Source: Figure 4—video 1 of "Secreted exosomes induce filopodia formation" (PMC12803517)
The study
The authors ask whether extracellular vesicles secreted by cells, and the proteins they carry, have any role in filopodia (thin actin-rich protrusions) in cancer cells and neurons. One protein they test is endoglin, a TGF-β co-receptor.

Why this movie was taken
To follow filopodia over time in living cells with normal or reduced endoglin. The cells are B16F1 mouse melanoma cells on poly-D-lysine-coated glass. Three panels, left to right: shScr (control shRNA), shEng-1 and shEng-2 (stable lines with two different shRNAs against endoglin). All were transiently transfected with tdTomato-F-tractin, which labels filamentous actin. Contrast is inverted, so darker means more signal, and brightness/contrast was adjusted for display; expression can differ between cells. Confocal, 60x oil objective, one image every 30 s for 15 min; each time point seems to be repeated for about 10 frames in the file. No clock is printed. Scale bar 10 µm (in the left panel).

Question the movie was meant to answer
Do the formation and lifetime of filopodia differ between control and endoglin-knockdown cells, and if so, how?

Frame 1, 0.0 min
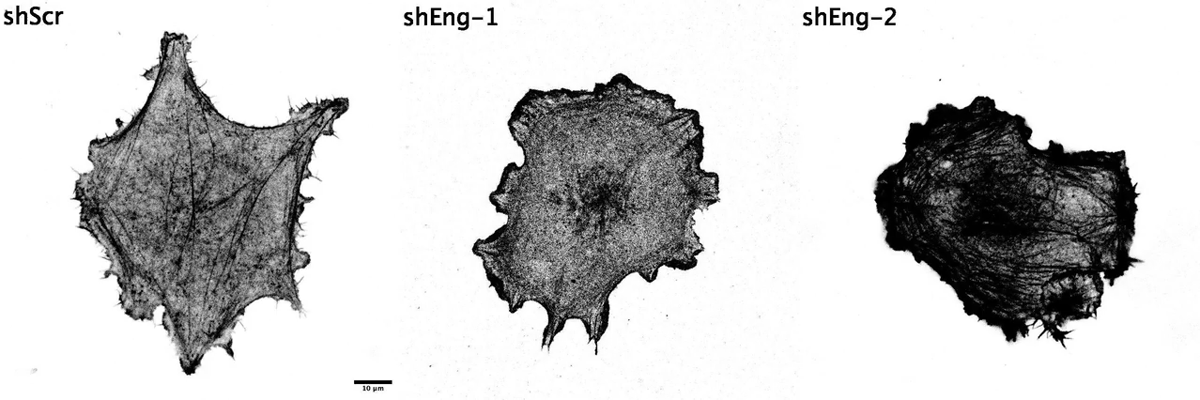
These melanoma cells shape their edges by building actin against the plasma membrane: Arp2/3-branched networks push out broad lamellipodia and ruffles, while formins and Ena/VASP elongate parallel filaments that fascin bundles into filopodia. A filopodium persists while tip assembly keeps up with retrograde flow and its bundle and adhesions hold, and otherwise retracts, typically within minutes in other cells. Endoglin, a TGF-β co-receptor that can travel on extracellular vesicles, may feed into this balance. Its knockdown tests whether filopodia form less often, last less long, or both, and F-tractin reports the filamentous actin in each.

At the start, the control cell is spread and under tension, with long stress fibres running to pointed corners and concave edges between them, and many fine, short filopodia fringe its margin. The shEng-1 cell instead carries a dense actin rim on blunt lobes, with a few tapered spikes, some of which may be retraction fibres. The shEng-2 cell is packed with actin bundles and bears a few spikes, clustered mainly near one corner; its near-saturated signal probably reflects reporter level or display as much as actin content, and could hide edge detail. One still of one cell per line shows neither formation rate nor lifetime.

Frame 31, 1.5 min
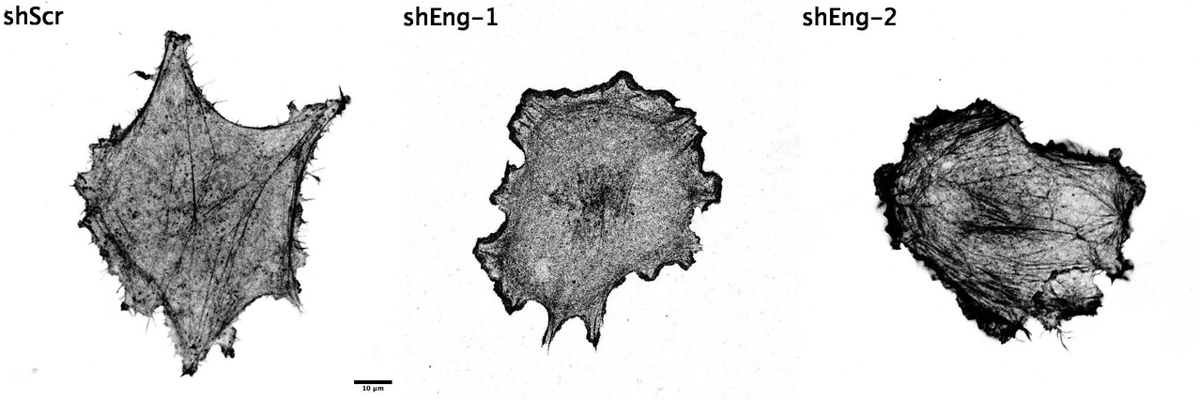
The control cell keeps replacing its edge protrusions while its body holds still. Its corners and stress fibres stay in place, yet fine filopodia along the sides and concave edges change between 30 s samples, and a side protrusion below the upper corner spreads, then narrows to a stalk with an actin-rich end. Filament assembly and retraction are probably nearly balanced there.

The shEng-1 cell remodels mainly its lobes: a pointed side corner broadens while the actin rim persists. Its two trailing spikes barely move, as anchored retraction fibres might.

The shEng-2 cell turns over its edge fastest. One straight, spiky end gives way to rounded ruffles or blebs and is drawn inward between them, while the corner spikes thin and fade. Its interior signal drops steadily but the bundles remain, so bleaching is likelier than wholesale disassembly, and may exaggerate the spikes' loss. Filopodial lifetimes need longer tracking.

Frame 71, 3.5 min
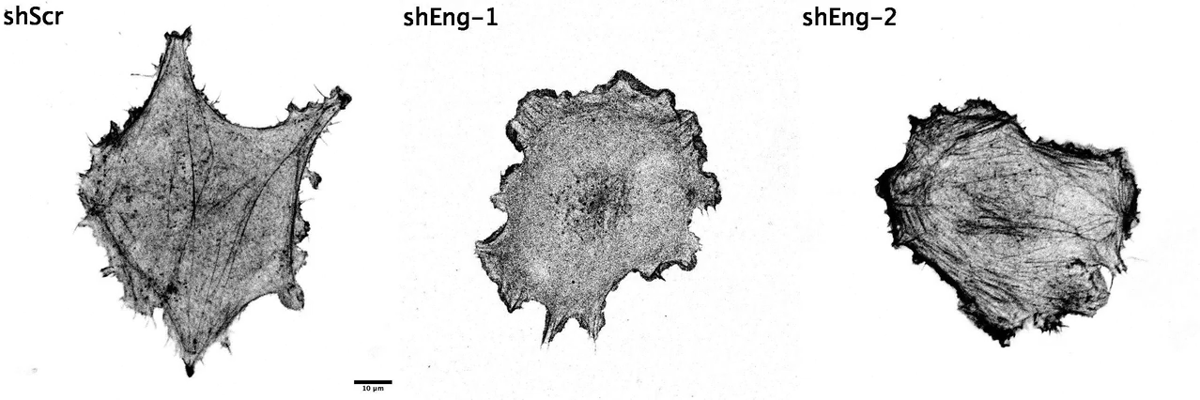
The shEng-2 cell now puts its actin turnover mainly into sheets, while its contractile core holds. Its straight end ruffles repeatedly: the border flattens, pushes out rounded, locally spiky folds around 3 min, then flattens again as bundles parallel to it become clearer. This suggests branched assembly followed by retrograde flow and myosin compaction into arcs. Beside that end, a lobe's sharp inner actin boundary breaks up and meshwork fills in behind it, while a thin margin extends toward the neighbouring corner. A spike at that corner lengthens and is not distinct 30 s later, perhaps shortened or caught by this margin.

The control cell still exchanges fine filopodia, but a side protrusion near its upper corner thins to a thread that persists, and its lower side corner swells into a rounded lobe, a bleb or a ruffle.

The shEng-1 cell's rim looks less solid, but the interior fades with it and the rim stays about 1.2 to 1.3 times as dense, so bleaching is likelier than a loss of edge actin. Its trailing spikes look more branched at their bases. One cell per line cannot attribute these differences to endoglin.

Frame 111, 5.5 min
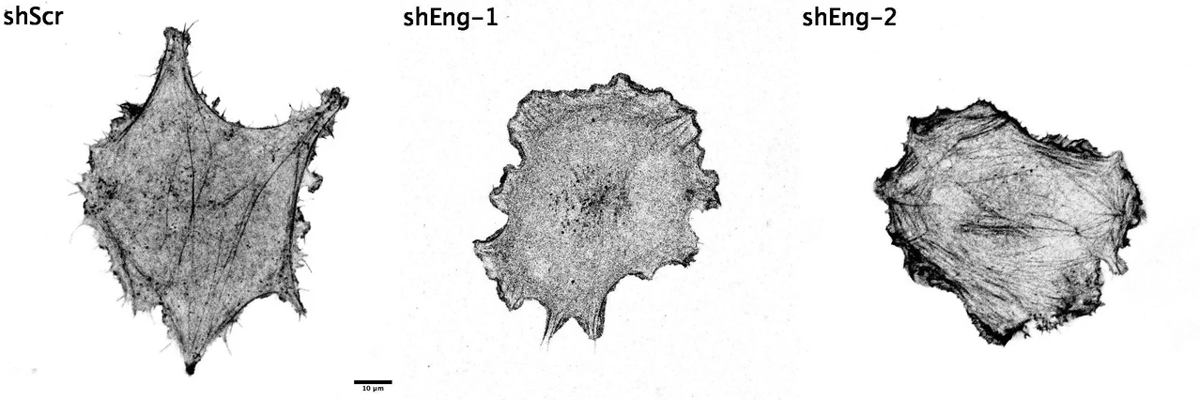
The shEng-2 cell spreads its ruffling to new stretches of edge while its contractile core holds. Along its concave upper border, the dense rim sharpens into parallel bundles by 5.0 min, then fresh spiky folds rise outside it, consistent with repeated branched assembly and myosin-driven compaction. The lower side near its blunt end throws out a broad fold from 5.0 min. The lobe beside the straight end first gathers dense, folded actin, then becomes more even, and the thin margin that bridged it to the next corner has opened. The loose central bundles narrow towards a persistent actin node, probably under tension.

The control cell's rounded lower lobe is gone by 4.0 min, leaving a pointed corner with fine spikes, so it was transient. Its filopodia differ in lifetime: many along the sides change between samples, but a long one at a side corner, about 7 µm, and the thread near the upper corner appear in every sample from 3.5 to 5.5 min. Tip assembly and adhesion probably hold these against retrograde flow.

The shEng-1 cell's rim dims in step with its interior, as bleaching would produce. Its trailing spikes hold as two tapered prongs, more like anchored retraction fibres than growing filopodia.

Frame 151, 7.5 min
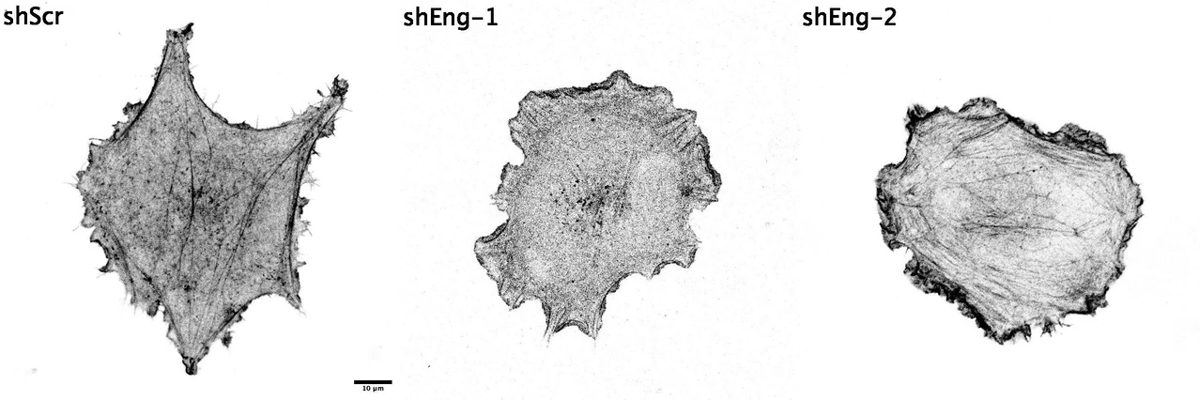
The shEng-2 cell closes the gap beside its corner and spreads, gaining about 5% in area, while its ruffles keep forming. The notch between the lobe and the neighbouring corner is still open at 6.0 min. By 6.5 min a continuous edge spans it and remains to 7.5 min, probably because the margins spread sideways into each other. The dense meshwork within that lobe then fades, leaving actin concentrated at the edge, so the lobe seems to be flattening. Along the concave upper border, spiky folds flatten by 6.0 min and a larger rounded fold rises by 7.0 min. The central bundles and node persist, so edge turnover leaves this core largely intact. Short spikes clustered on the lower margin change shape between samples, so this cell still makes spiky protrusions.

The control cell keeps exchanging fine filopodia, yet its long side-corner filopodium lasts until 7.5 min, by then short. Its upper side corner bends into a hook at 6.0 to 6.5 min, then straightens and pushes outward by 2 to 3 µm, ending in a compact, actin-rich tip. Its thread-like side protrusion is no longer distinct.

The shEng-1 cell's trailing prongs shorten as the notch between them shallows from about 6 to 3 µm, consistent with slow retraction or membrane filling in at their bases.

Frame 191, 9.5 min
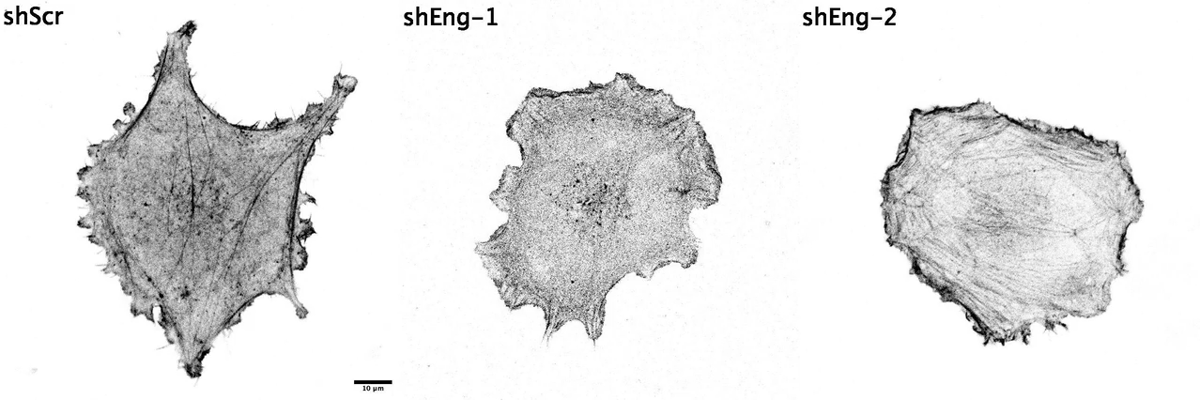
The shEng-2 cell completes another round of ruffling along its lower side near the blunt end. The spiky fold there compacts into a dense rim by 8.5 min, fresh folds rise outside it by 9.0 min, and these are flatter by 9.5 min. Branched assembly followed by inward flow and compaction probably drives this sequence. The large fold on the upper border collapses into a narrow, jagged fringe, and the blunt end becomes smoother. Central bundles grow fainter while their node persists, so some loosening may add to bleaching. Short spikes on the lower margin still change shape.

The control cell pushes its upper side corner outward by another 2 to 3 µm as the compact tip opens into a paler knob, so this corner protrudes while others stay pinned. It draws its lower side corner into a thin stalk with a rounded tip, probably an adhesion-held remnant as the adjoining edge retracts. Small lobes and fine filopodia keep changing along both sides.

The shEng-1 cell's radial bundles fade in one upper lobe. The notch between its prongs deepens again to about 5 µm while their tips hold, so the earlier shallowing was reversible. A side corner frays into fine parallel spikes, probably fibres left as membrane draws back.

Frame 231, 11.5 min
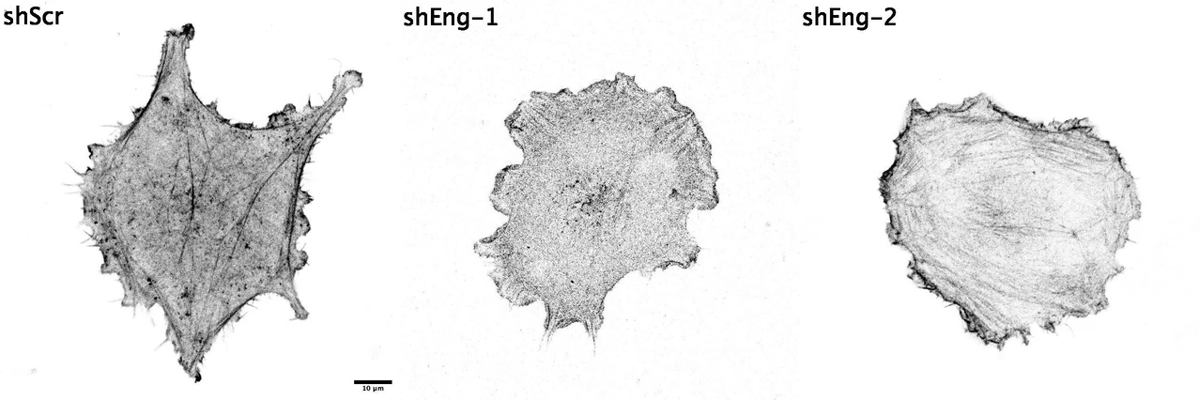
The shEng-2 cell ruffles again, with different stretches of its edge out of phase. At its blunt end, folds bulge out by 10.0 to 10.5 min, compact into a dense band by 11.0 min and lie flatter by 11.5 min. The neighbouring lower side condenses its broad fold into a rim, then shows fine spikes outside it, while spiky folds rise again on the upper border. Local bursts of branched assembly followed by inward flow probably explain this. The cell also extends a fine filopodium of about 9 µm from its lower margin by 10.5 min, still visible but shorter at 11.5 min, so it can make long ones. The bridged lobe gains a dense rim by 10.5 min that fades by 11.5 min, and from 11.0 min the margin beside the neighbouring corner draws in, leaving that corner pointed.

The control cell loses the small rounded lobes near its upper corner, and by 11.5 min long, fine filopodia stand out along that side. Its upper side knob advances about 2 µm more. Its lower side stalk persists, supporting anchorage.

The shEng-1 cell's prongs narrow into thin, apparently split spikes with nearly fixed tips, which fits retraction fibres better than new filopodia. Its rim dims about as fast as its interior, mostly as bleaching predicts.

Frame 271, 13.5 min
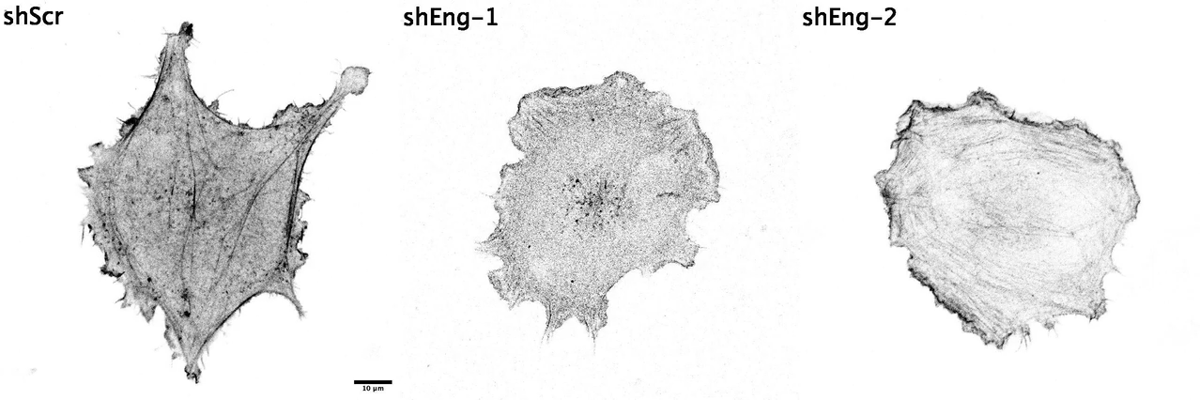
The shEng-2 cell keeps ruffling locally, but its margin pulls in on either side of the corner it had bridged. Smooth concave arcs now flank that corner, which stays out as a pinned point with a thin spike, so the earlier bridging did not last; the arcs probably hang under tension between adhesions. Along the lower side near the blunt end, a dense rim with fine spikes gives way to a broad, thin fold by 12.0 to 12.5 min, which compacts into a dense band by 13.5 min, as expected if branched assembly is followed by inward flow. The upper border flattens by 12.5 min, then folds outward again. Its central bundles and node survive but grow fainter.

The control cell holds one long, curved filopodium at its side corner through 13.0 min, then replaces it with a small lobe by 13.5 min, while a compact, actin-rich ruffle forms nearer the upper corner from 12.5 min. Its upper side knob advances about 2 µm and broadens. Its lower stalk loses its rounded tip and tapers but stays extended, which still suggests anchorage.

The shEng-1 cell shifts its edge actin: one upper lobe regains a denser rim by 13.5 min while the next lobe's rim weakens. Its side lobes flatten, leaving short spikes, and its prongs persist as the notch between them deepens.

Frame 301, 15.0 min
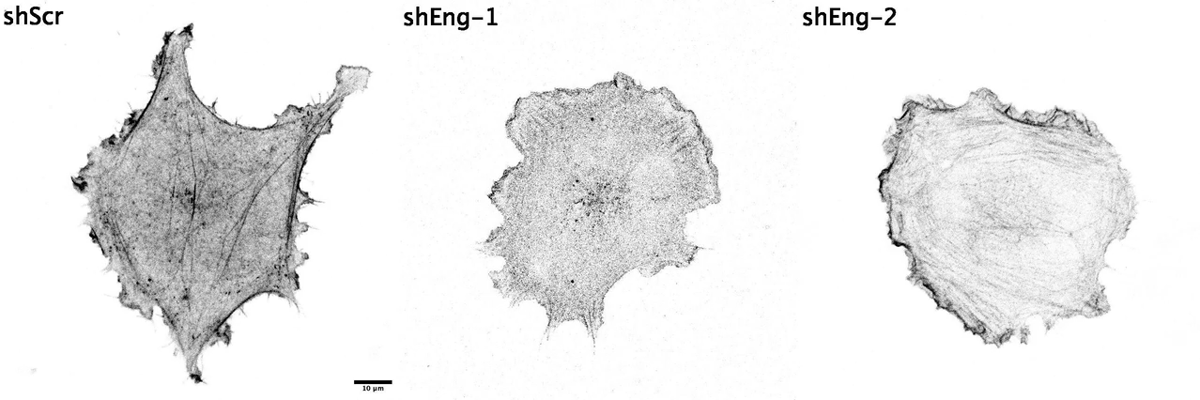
The control cell stays anchored at most of its corners while its sides trade filopodia for small actin-rich folds. Long, fine filopodia on its lower side margin stand out at 14.5 min but not 30 s later, and a dense fold appears beside the bottom corner by 14.5 min and persists. A bundle inside that margin sharpens, probably as myosin gathers edge-derived filaments. The lower side stalk shortens by about 3 µm, so its anchorage is probably failing, while the upper side knob stops advancing.

The shEng-2 cell rebuilds a broad lower fold at 14.0 min and compacts it by 14.5 min, and its upper border folds out again. The end flanking its pinned corner loses its dense rim and draws further in, so the cell gains ground on some sides and gives it up on another. Its central node persists.

The shEng-1 cell loosens its rim at the top but gathers dense actin on a side lobe by 15 min. Its prongs hold, still resembling retraction fibres, and other thin spikes project from its side lobes.

All three cells thus make edge protrusions to the end, with the control showing the most fine filopodia. Sampling every 30 s misses the briefest filopodia, and counting retraction fibres would inflate lifetimes, so an effect of endoglin needs many tracked cells.

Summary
These melanoma cells balance actin assembly at the membrane against retrograde flow, myosin contraction and adhesion, so edges change within a minute or two. F-tractin shows three versions of this balance. The control cell keeps its long stress fibres, concave edges and most corners for 15 min while fine filopodia come and go along its margins; some change between samples, but single long ones last 1.5 min (11.5 to 13.0 min) to 4 min (3.5 to 7.5 min). The shEng-1 cell keeps a rim of edge actin that shifts between lobes as the whole cell bleaches, and its two trailing prongs persist like retraction fibres. The shEng-2 cell turns over its edge fastest, repeatedly raising and compacting ruffles, probably through branched assembly and inward flow. It spreads by about 10%, mostly from 5 to 7.5 min, bridges a notch by 6.5 min and draws that margin in again from 11 min. Its long corner spikes fade early, but short ones persist nearby.

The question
The movie answers this partly. The control cell carries more fine filopodia: roughly 11 per image, against about 2 in shEng-1 until 10 min and 6 or 7 later, and 2 or 3 in shEng-2, where clustered spikes are undercounted. This is consistent with endoglin supporting filopodium formation, stability or both. Lifetime does not separate the lines. Some control filopodia last minutes, shEng-2 makes a 9 µm filopodium seen for at least a minute, filopodia shorter-lived than 30 s are missed, and the most persistent shEng-1 spikes are probably retraction fibres, which can interconvert with filopodia (PMC5626553). Fewer at any moment could mean rarer formation or faster loss. The displayed interior signal also falls to about 60%, 30% and 15% of its start in control, shEng-1 and shEng-2, so thin filopodia may be hidden in the knockdown cells. With one cell per line, endoglin cannot be assigned the difference without many tracked cells and a rescue.

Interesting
First, the shEng-2 cell ruffles in local, out-of-phase bursts, each compacting within a minute or two (8.5 to 9.5 min, 10.0 to 11.5 min), without a clear fixed period. Actin may be diverted from filopodia to branched networks. I am confident of the bursts, not of their link to endoglin. Kymographs at 2 s intervals, Arp2/3 inhibition and endoglin rescue would test it.

Second, the control cell's upper side corner hooks at 6.0 to 6.5 min, then advances about 9 µm by 13.5 min and stops, opening into a pale fan. It may be a small lamellipodium beginning a new front, or a thin membrane remnant, though steady advance favours protrusion. Labelling Arp2/3, paxillin and membrane would distinguish these.

Third, F-actin puncta cluster near the centre of the shEng-1 cell throughout and are more scattered in the control. They could be invadopodia-like structures, endocytic sites or dorsal microvilli; I am unsure which. Z-stacks, cortactin and Tks5 staining, and gelatin degradation would tell, and CD63-pHluorin would show whether vesicles are secreted there.

